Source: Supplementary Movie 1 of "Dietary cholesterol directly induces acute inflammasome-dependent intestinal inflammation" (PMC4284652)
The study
The authors feed zebrafish and mice fatty or cholesterol-enriched diets and examine the intestine for immune cells, signalling and function, after one short meal or after longer feeding.

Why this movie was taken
It is the control-diet example for the analysis of gut motility after extended feeding. A live Tra-/-;Nac-/- mutant zebrafish larva, 15 days post fertilization, was fed standard larval food (ZM, no added cholesterol) for 10 days, anaesthetised in MS222 and laid on its side. The view is the distal intestine in bright field, a single panel with no fluorescent marker. The methods give one image per second for 2.5 or 5 min; the 300 frames fit 5 min. No clock or scale bar is visible in the frames, and head-tail orientation is not labelled.

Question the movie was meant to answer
Does the distal intestine of a larva on the control diet move, and if so where, how far along the gut and how often?

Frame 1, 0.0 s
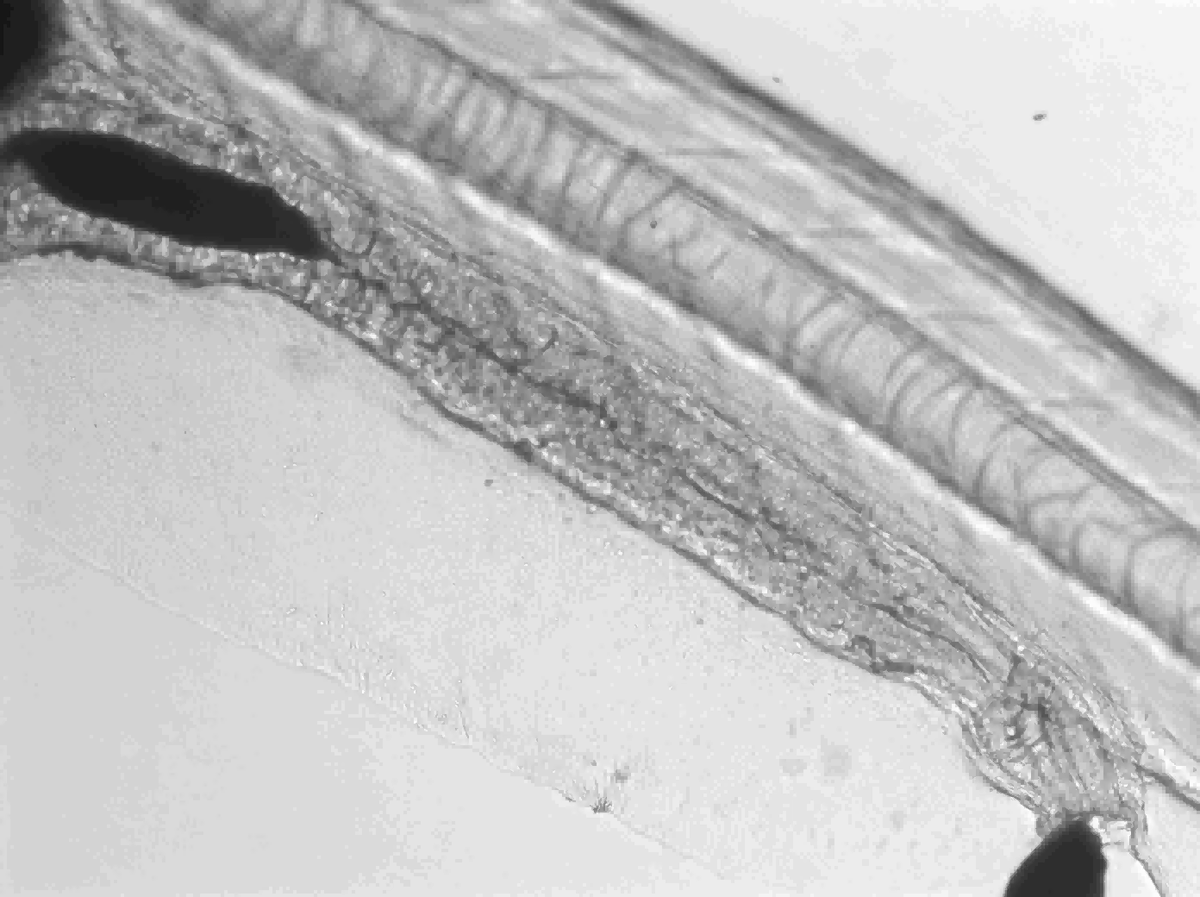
The larva's distal intestine may be at rest, between movements or partway through one; a single frame cannot tell these apart. It runs beneath the notochord, recognisable by its large vacuolated cells, to the vent at the edge of the ventral fin fold, so the head lies beyond the end with the large opaque mass and the tail beyond the vent.

The gut is an epithelial tube wrapped in thin circular and longitudinal smooth muscle. In zebrafish, as known from other work, enteric neurons and interstitial cells of Cajal coordinate this muscle: contraction behind a bolus and relaxation ahead of it push contents along, while local contractions mix them. MS222 at usual doses blocks nerve action potentials rather than muscle itself (PMC4121177), so it stills the body by silencing its motor nerves. It may dampen enteric nerves too, but should leave gut muscle able to contract. With no added cholesterol in the food, this larva sets the baseline for where waves start, how far they travel and how often.

An opaque bolus, probably compacted food residue, stretches the lumen and tapers toward the vent. Beyond it the lumen is nearly closed, its folded epithelial surfaces meeting along a dark, crooked line. A second dark mass sits at the vent, probably faeces being expelled, which suggests recent transit. The bolus and the folds will serve as natural markers of wall movement.

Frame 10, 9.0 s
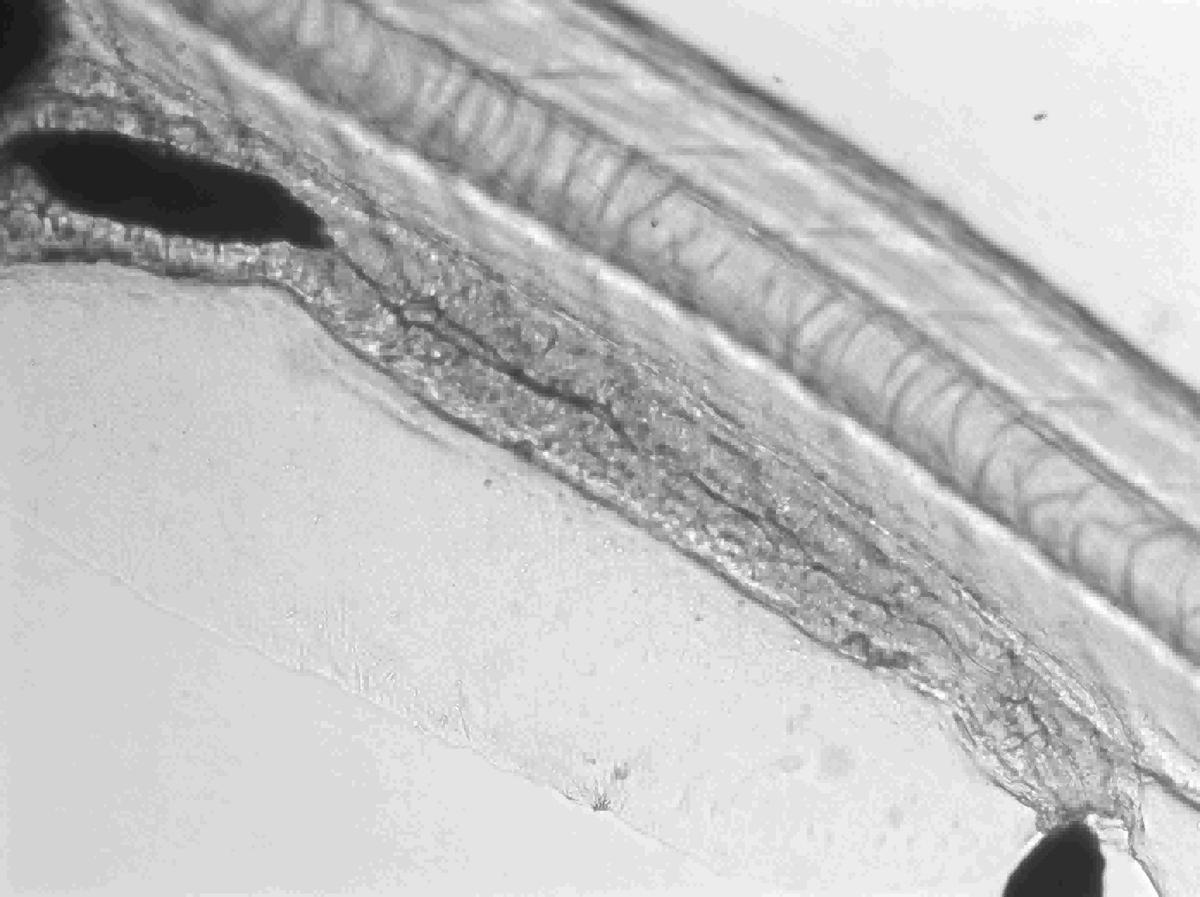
The distal gut is moving, which settles the question left open at 0 s: its wall still contracts under MS222 while the notochord and body wall stay still, so this is intestinal muscle rather than a body twitch. The clearest change is around the bolus. The ventral wall settles outward at the bolus's head end and tightens toward its tapered tip, and just beyond the tip a small epithelial fold shifts gradually toward the vent. The crooked lumen there draws into a straighter, sharper line, partly perhaps because tissue moved into focus.

This probably reflects slow circular contraction passing toward the vent, with longitudinal muscle stretching the folds, but nine seconds cannot establish a full wave. The bolus tip lifts slightly without advancing, so no net transport is visible yet. Near the vent the folds also rearrange and close up, while the expelled mass stays put. Whether the two regions are coordinated is unclear.

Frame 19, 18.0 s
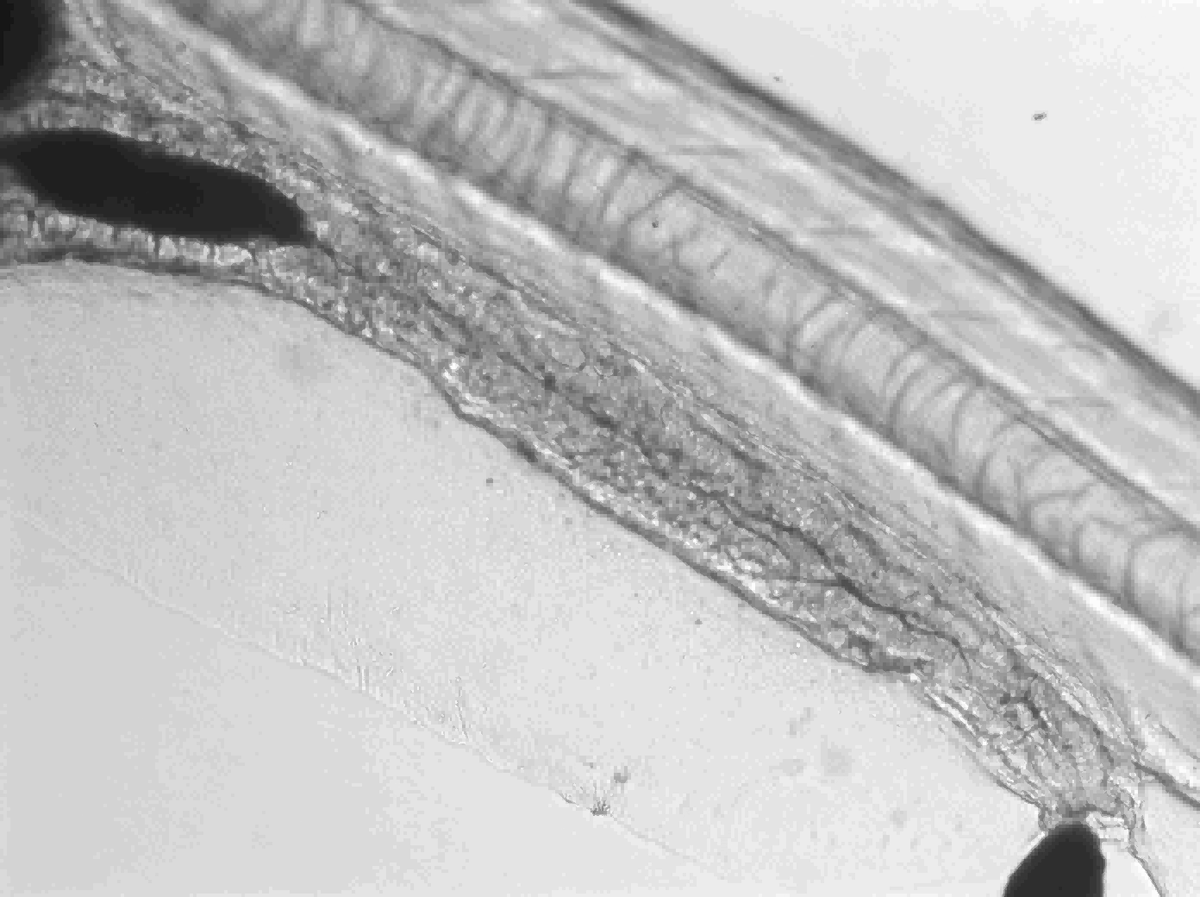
A contraction is travelling along the distal gut toward the vent, which strengthens the earlier guess. The inward movement of the ventral wall begins just beyond the bolus tip and advances over about two-fifths of the distance from bolus to vent, at a nearly steady pace of roughly a twentieth of that distance per second. Tissue ahead of it is drawn toward the vent. The lumen's sharp dark line fades near the bolus, and a distinct crease now lies farther toward the vent. Circular muscle is probably squeezing the epithelial folds together as the contraction passes, though some of the fading could be tissue leaving focus.

The contraction is not transporting the bolus. Its tip slips slightly back toward the head, probably because the squeeze lies beyond the bolus rather than behind it, or because longitudinal muscle is shifting the whole wall. The nearly empty segment is therefore contracting without carrying visible residue. Folds near the vent still change shape, but the mass there stays put, and it remains unclear whether this contraction will reach the vent.

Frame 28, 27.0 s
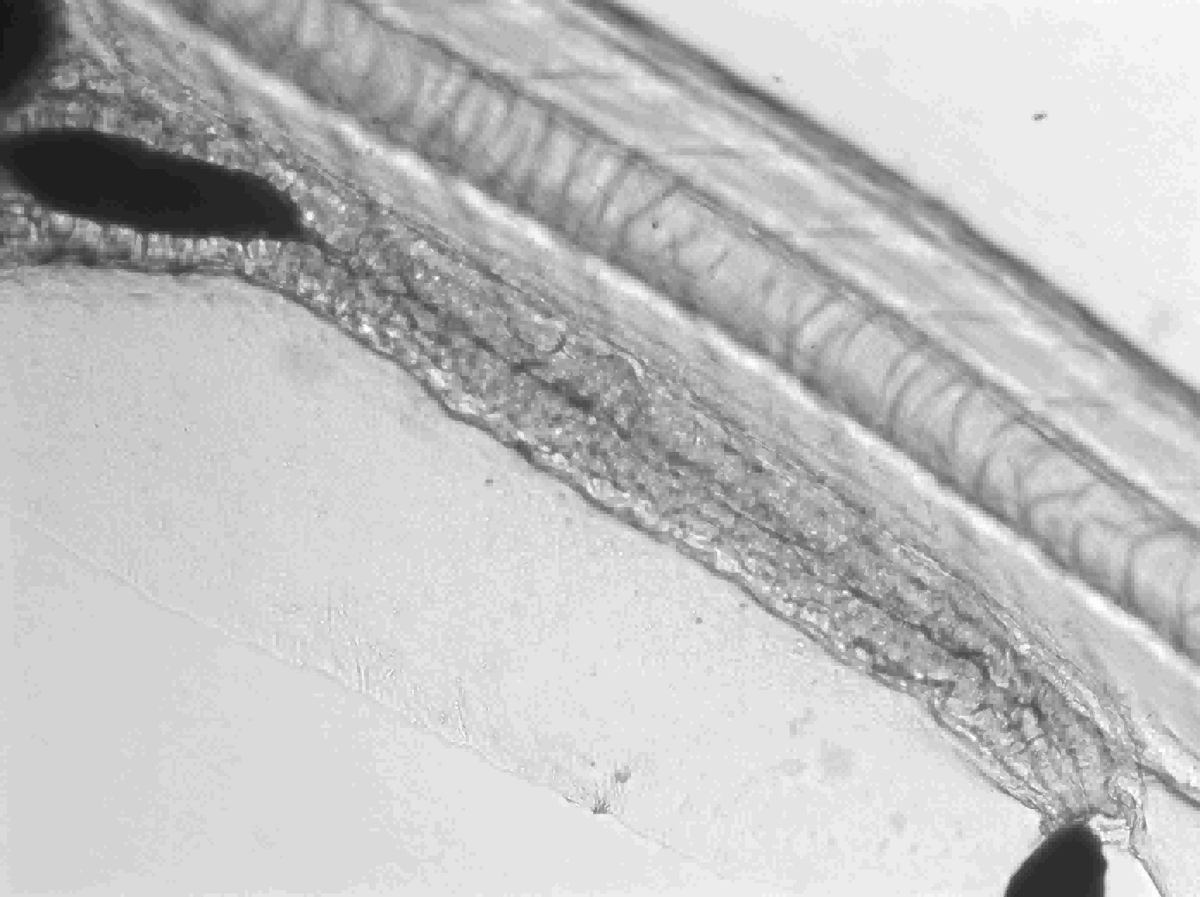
The contraction has moved into the segment near the vent, so it covers most of the gut between the bolus and the vent. The closed lumen's dark crease disappears from its head-side end while its vent-side end slips toward the vent, slowly until about 22 s and then faster. A ventral fold moves the same way, and the folds near the vent crowd together. Real tissue displacement must therefore contribute, though some fading may be loss of focus. Circular muscle is probably pressing the epithelial surfaces together while the wall is drawn vent-ward.

Behind it, the ventral step beyond the bolus flattens, and late in the interval a curved fold drifts slightly back toward the head and sharpens. This looks like relaxation and elastic recoil after the wave has passed.

The bolus barely moves and the mass at the vent stays put. The wave still carries no visible residue, and nothing shows the anal opening responding.

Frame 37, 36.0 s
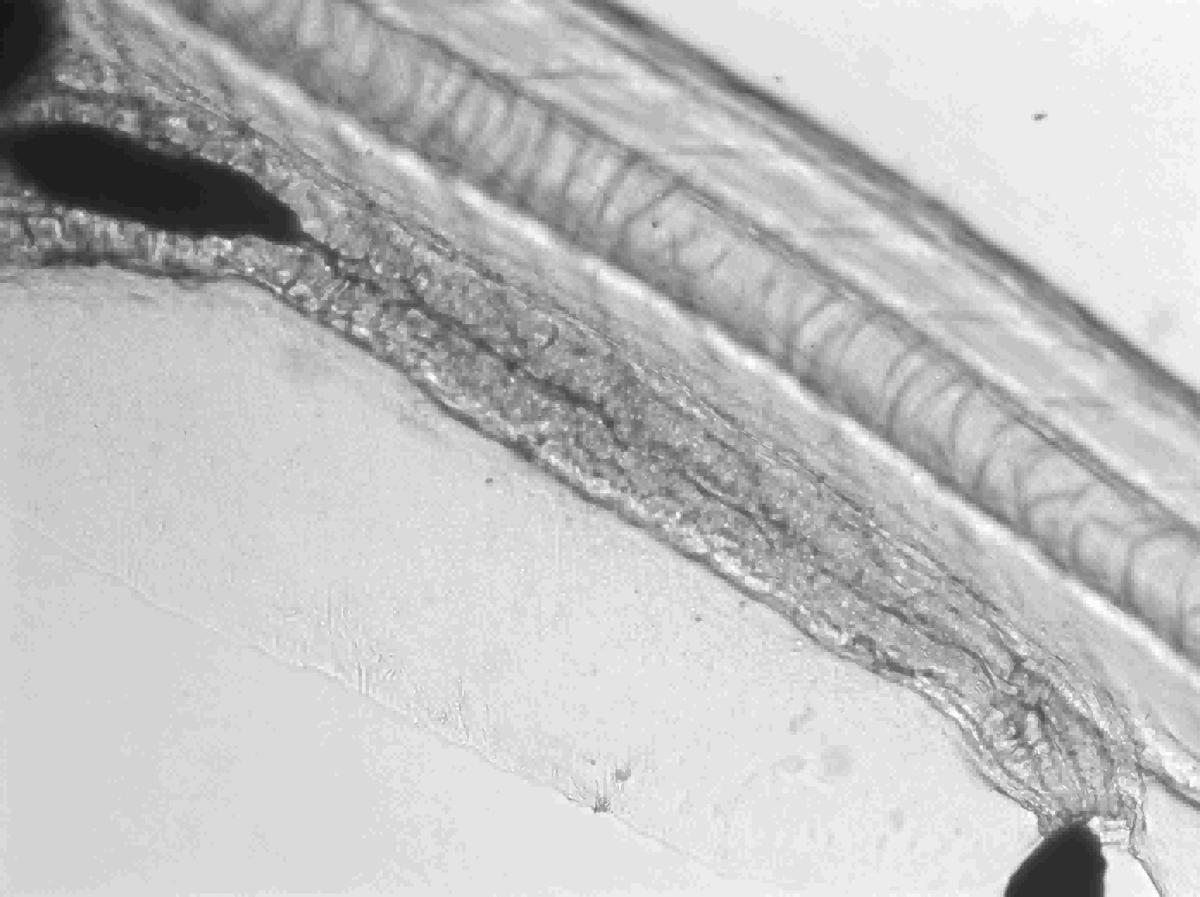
The first contraction has now squeezed the segment just inside the vent, while the bolus end appears to be starting another, so this gut seems to contract repeatedly. Near the vent, the zigzag ventral folds smooth out and the epithelium gathers into a compact knot, with the wall just headward drawn straighter. The mass outside stays put, so the wave reaches the terminal segment without visible expulsion.

Headward of that, the tube is recovering: the mid-gut tissue that the wave drew toward the vent, by about a twentieth of the bolus-to-vent distance, has sprung back almost to where it began. The wave therefore swings the wall to and fro rather than carrying it along. The dark seam where the epithelial surfaces meet also returns, eventually running from the bolus tip to about mid-segment, though refocusing may contribute.

Around the bolus, the ventral epithelium thickens and the bolus's underside lifts. Its tip dips slightly toward the vent until about 33 to 34 s, then slips back by 36 s as transverse creases gather just beyond it. That late, quick change probably reflects new circular contraction, with longitudinal shortening possible too. If it travels, it would follow the first wave, which began beside the bolus in the opening seconds, by a little over 30 s; so far the bolus is nudged, not transported.

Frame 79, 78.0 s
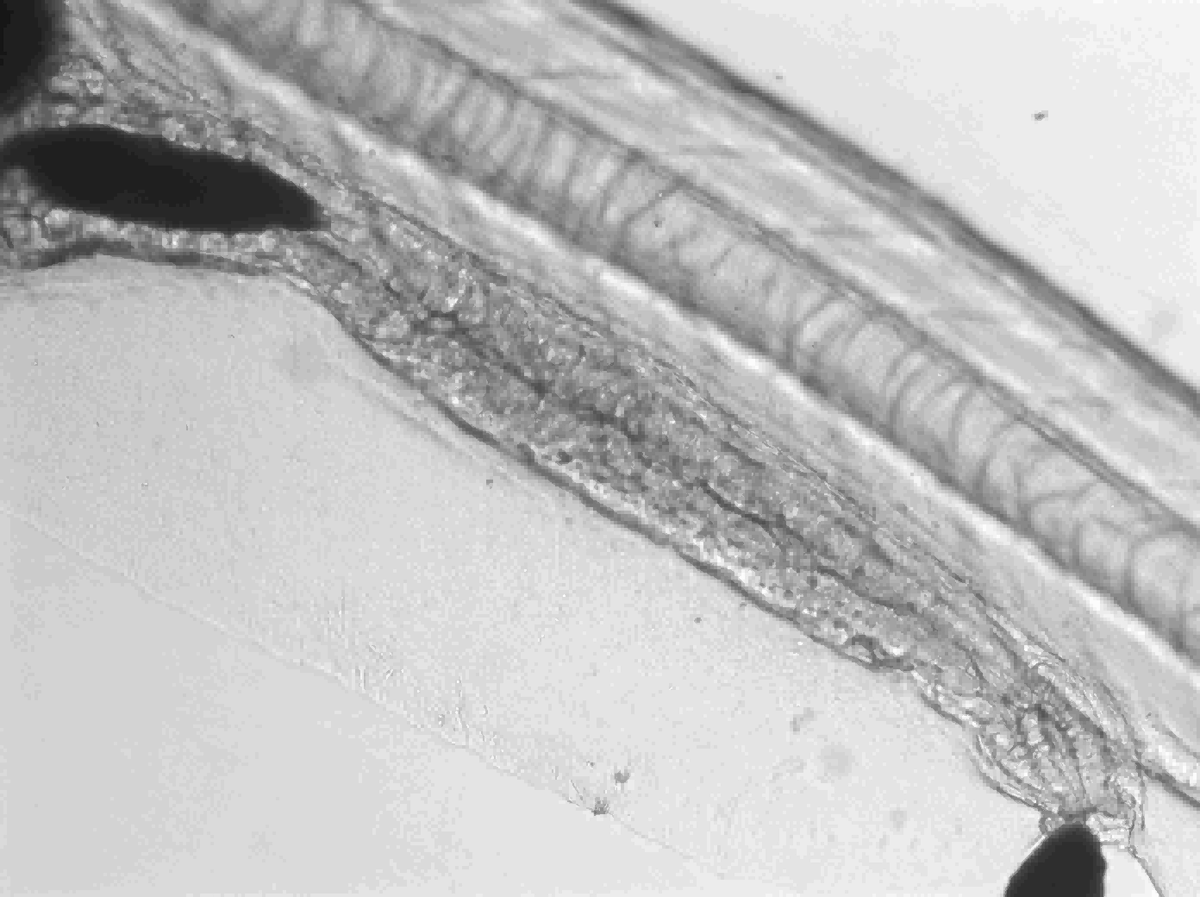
The distal gut keeps contracting, and the squeeze suspected at 36 s develops into a second full wave. By 50 s the segment beyond the bolus tip is a narrow neck ending in a sharp ventral step. The inward movement passes mid-gut at about 52 s and gathers the folds inside the vent by about 60 s, roughly 35 s after the first wave at each place. A fresh narrowing sits just past the bolus at 78 s, about 34 s after the last one, so a third wave is starting.

Beside the bolus the ventral wall behaves differently. From about 50 s shallow constrictions run along it from near the bolus tip toward the head, recurring about every 12 s and crossing about half of the bolus in roughly 6 s. This opposite direction fits other zebrafish work, in which contractions spread both ways from the mid-intestine (PMC7859111), although this site is more distal. The bolus rocks in step with them. It slips headward until about 52 s, swings vent-ward by about a sixth of its visible length by 70 s as the wall draws in beneath its head half, then loses over half of that by 78 s. The wall closing behind the bolus probably pushes it, although longitudinal shortening could also carry it.

Near the vent, the folds fan open and the ventral wall bulges by 78 s, suggesting relaxation, but the mass outside stays put.

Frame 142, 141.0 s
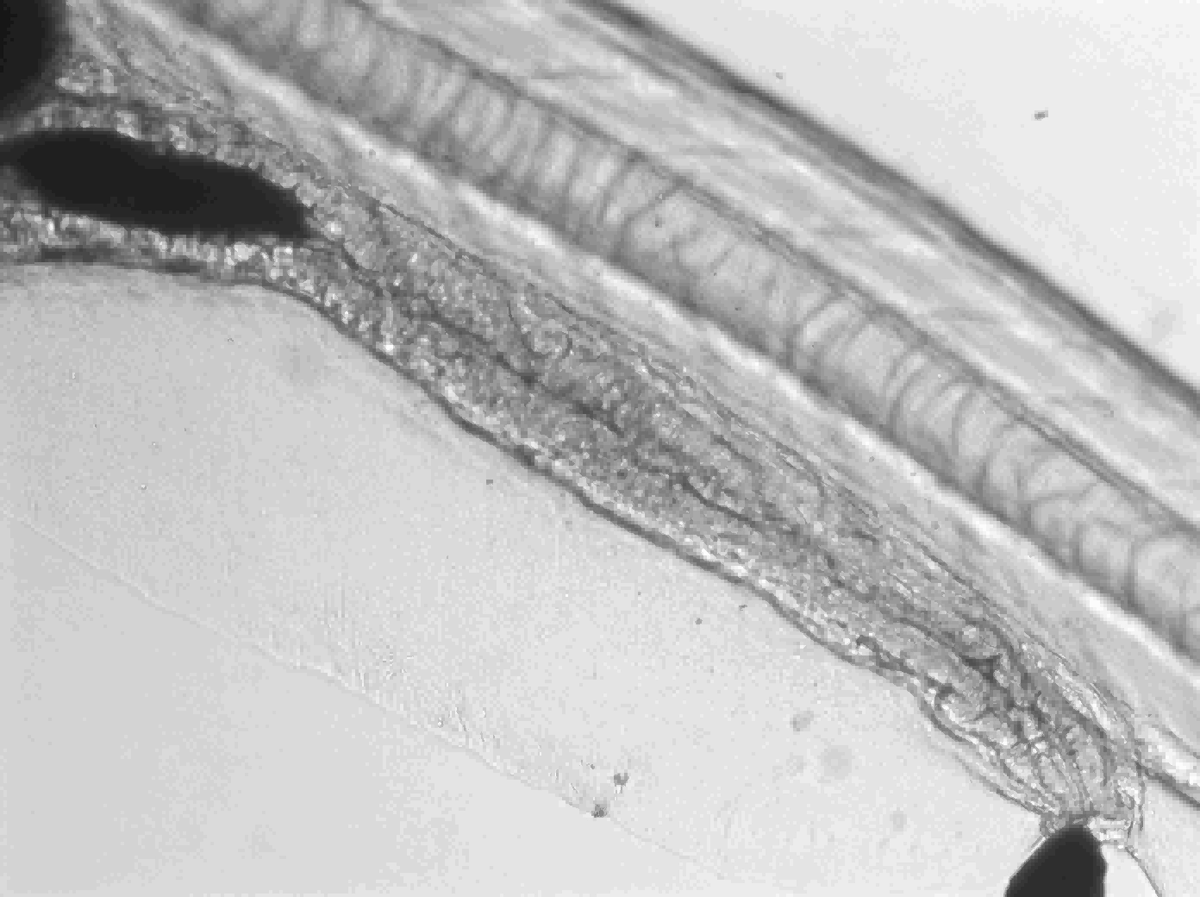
The distal gut runs two more waves at a steady pace. The third, which was starting at 78 s, passes mid-gut near 88 s and gathers the folds inside the vent at about 95 to 100 s. In the fourth, the segment beyond the bolus is broad at 105 s, draws into a neck with a ventral step by 114 to 118 s, and sends a crease from mid-gut at 123 s to a compact knot of folds inside the vent by 136 to 141 s. By then the bolus end is broad again, as at 105 s. One cycle takes about 37 s, or 1.6 per minute.

This matches the weak, regular, vent-ward gut movements of younger anaesthetised zebrafish larvae, 1.7 per minute at 7 days with or without a bolus, which were attributed to slow waves probably set by interstitial cells of Cajal (PMC8821699). A pacemaker, with or without enteric nerves, is thus the likeliest source here, still working under MS222.

The headward ripples beside the bolus continue until about 105 s, and the bolus rocks toward the vent with them at about 80, 93 and 105 s; then both weaken. Its tip ends almost where it was at 78 s, so it rocks without net transport. With the mass at the vent still in place, these contractions probably stir or prime the gut rather than emptying it.

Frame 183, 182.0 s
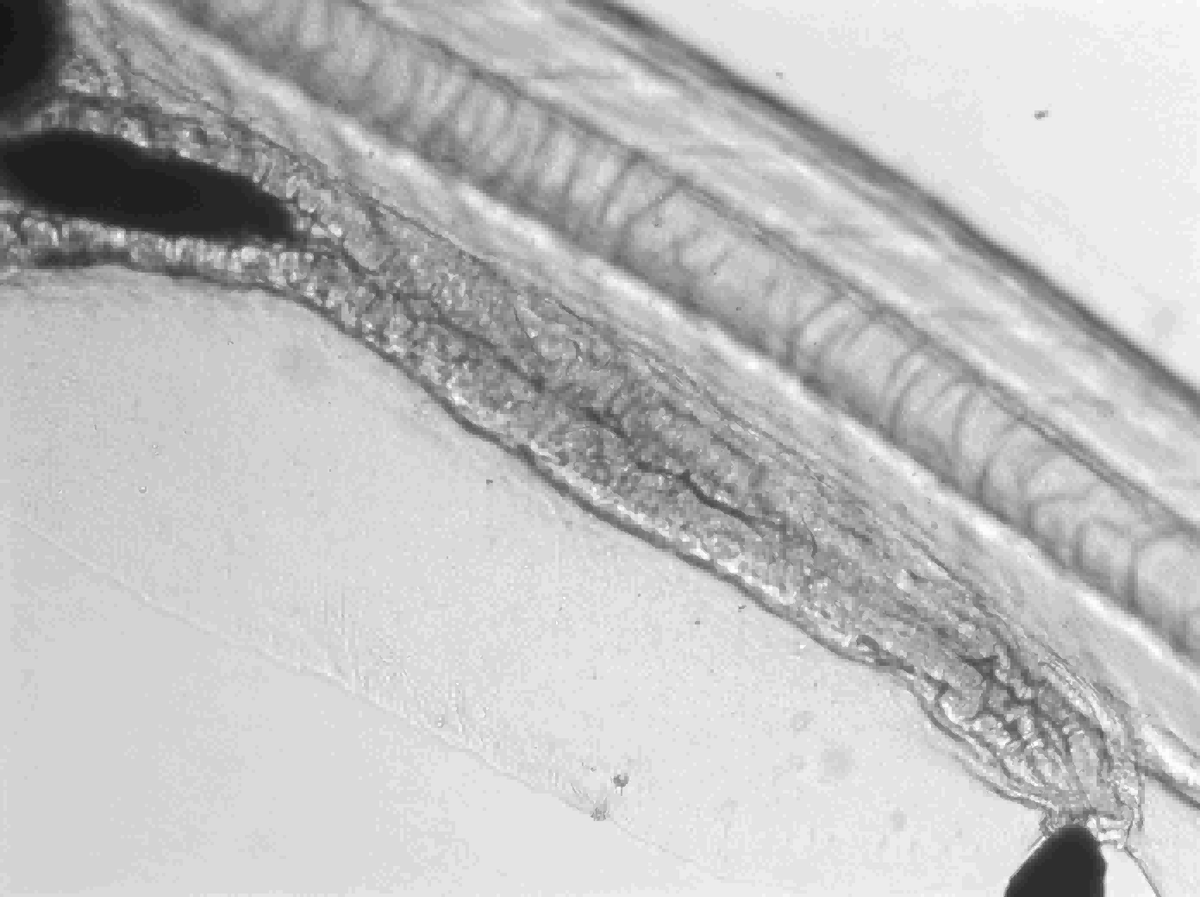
The distal gut completes another contraction on nearly the same schedule, so its rhythm is holding. By 155 s the ventral wall has drawn into a step just past the bolus tip. The step is near mid-gut at 162 s, the wall behind it crumples by 168 s, and the folds inside the vent form a compact knot again by 175 s. The wave thus crosses most of the bolus-to-vent segment in about 20 s, roughly half a cycle, leaving the rest for the wall to relax.

At 182 s the bolus tip slips headward as creases gather beyond it, much as at 36 s. That suggests the next contraction is starting, and a spacing of four cycles fits the earlier estimate of about 36 s. A pacemaker setting both rhythm and starting site remains likely, though nerves and muscle cannot be separated here.

The bolus makes no net vent-ward progress and the mass at the vent stays put, so these regular waves are still not visibly emptying the gut.

